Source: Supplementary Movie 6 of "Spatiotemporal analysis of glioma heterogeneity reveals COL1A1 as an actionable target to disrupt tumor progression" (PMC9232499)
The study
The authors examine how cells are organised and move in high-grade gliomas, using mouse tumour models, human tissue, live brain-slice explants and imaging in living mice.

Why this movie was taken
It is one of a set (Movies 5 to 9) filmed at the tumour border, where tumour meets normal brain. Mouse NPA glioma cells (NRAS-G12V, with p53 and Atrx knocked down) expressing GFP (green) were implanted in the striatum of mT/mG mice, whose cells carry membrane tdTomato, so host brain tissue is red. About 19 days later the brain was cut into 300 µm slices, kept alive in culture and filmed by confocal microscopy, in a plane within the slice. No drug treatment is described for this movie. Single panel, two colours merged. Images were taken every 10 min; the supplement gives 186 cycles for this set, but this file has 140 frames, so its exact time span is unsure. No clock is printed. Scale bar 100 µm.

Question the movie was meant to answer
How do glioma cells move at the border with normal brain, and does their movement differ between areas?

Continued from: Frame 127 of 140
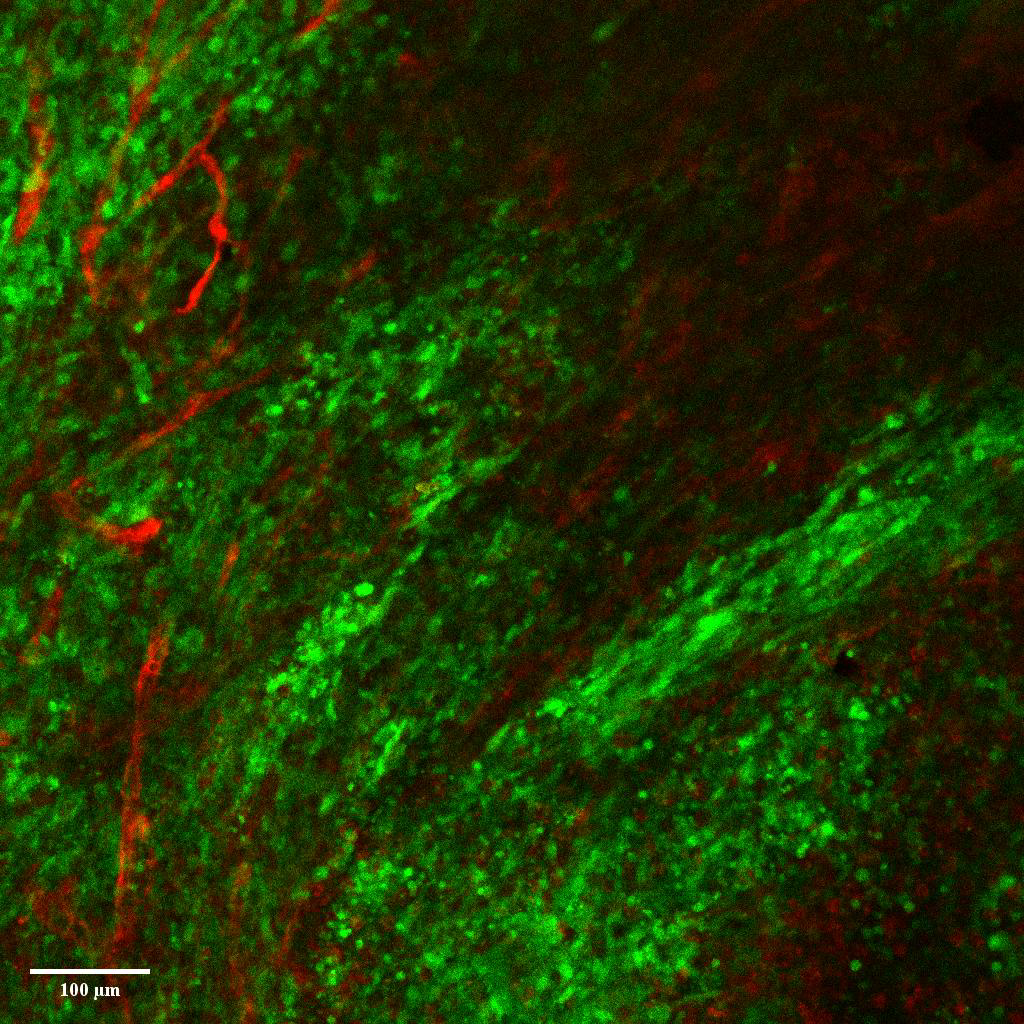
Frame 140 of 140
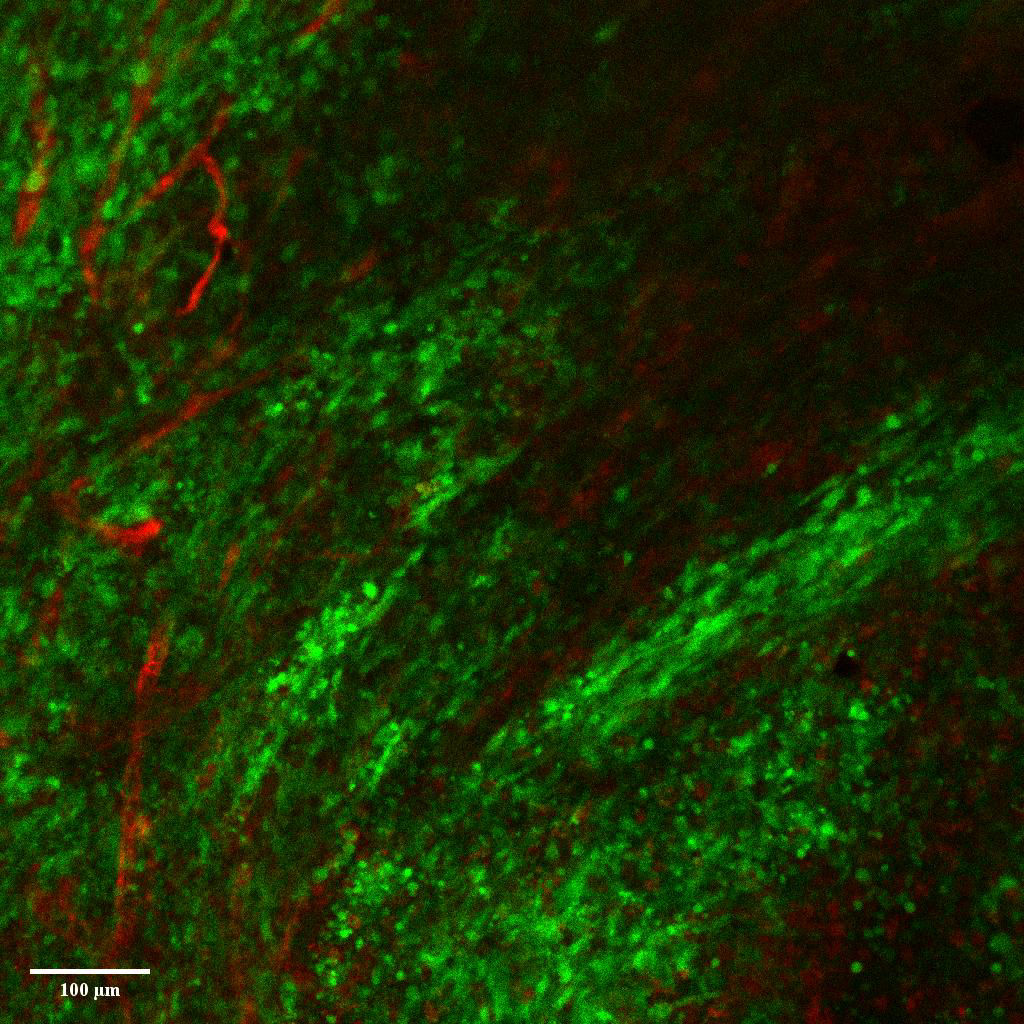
The oblique band's glioma cells stay aligned and almost still. Over about two hours the bright patch in its middle keeps its place and its contrast with the rest of the band, and the knot at the tapered end lingers. Both therefore look like settled bunches or overlaps of cells rather than traffic passing through. The process or slender cell from the smaller cluster keeps its alignment but closes the gap no further, so a link to the cells above isn't established.

Below the band, short and round cells change only slightly around the same newer round body. Vessel tdTomato and glioma GFP both weaken while the layout holds, probably by bleaching, a small depth change or failing tissue rather than vessel loss.

Across the movie, border areas differ in how cells are organised more than in how fast they move: an aligned band, unordered cells below it, and little advance into host-rich tissue apart from one cell's early step. Movement slows in both tumour areas, while the band's order rises and then levels off. The lower-right host tissue slid about 45 µm with its GFP cells, mostly early, probably by mechanical relaxation. A fibre tract, matrix or the elongated cells themselves could maintain the band.

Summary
Over about 23 hours (if every frame is 10 min), GFP-labelled glioma cells rearranged within a largely stationary border, and this rearrangement slowed. An oblique band, lumpy at the start and roughly parallel to nearby host vessels, became steadily better aligned until about 18 h and then held that order. Its cells didn't visibly stream: bright bodies that could be followed moved about 1.4 µm/h at first and 0.6 µm/h at the end, when they were hardly faster than host structures. Below it, shorter cells moved at similar speeds and slowed likewise, but never gained a common axis. One cell at the top border made a step of about 30 µm into host-rich tissue between roughly 3.5 and 4.5 h, then stayed parked. In the lower right, host tissue slid about 45 µm together with its scattered GFP cells, fastest in the first hours. One round body below the band held still until about 15 h and faded; another formed nearby at 15 to 16 h and stayed. Host tdTomato and GFP dimmed, especially late, so bleaching, depth change or failing tissue probably contributes.

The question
Partly answered. The areas differ clearly in alignment, but not in typical speed: band and lower area are both slow and both slow down. Frames 37, 73, 109 and 140 show the lasting contrast in order, and frame 1 shows that the band sharpened from a lumpier start. Followed bodies in the band moved both ways along its axis, with a slight early bias toward its tapered end, too small to call a flow. This method favours slow, bright cells; fast cells in dense tissue, or cells leaving the plane, would be missed. It does detect the tissue slide in this movie and faster cells in other border movies of the set, so the slowness here isn't just poor detection. Tumour gain into host tissue was confined to single cells. The coordinated movement in the lower right isn't invasion, because host tissue moved with it.

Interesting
First, order rises while motion falls, so the band may be a settling structure rather than a moving stream. I'm confident of both trends, less of the cause: long culture, light damage, crowding or adhesion could slow the cells. The guide is also open. Glioma stem cells follow axon bundles in striatum (PMC6503361), yet U251 cells in slices followed vessels and not white matter (PMC6818150); collagenase dismantles glioma oncostreams in culture (PMC11095212); and in a model, stretching cells alone increases stream formation (PMC7244185). Staining the filmed slice for myelin, axons and collagen, with a viability dye, would separate these.

Second, the top-border cell's long rest and quick step suggest saltatory invasion, as in migrating neurons. Confidence is moderate, because a swap of two cells in depth could mimic it. Sparse nuclear labelling in three dimensions, filmed every minute or two, would test it.

Third, host tissue sliding past a stationary tumour edge, and slowing, suggests release of stored stress or settling after slicing. I'm confident that host and GFP cells move together, but not of the force. Embedded beads and tumour-free slices would show whether the tumour is needed.

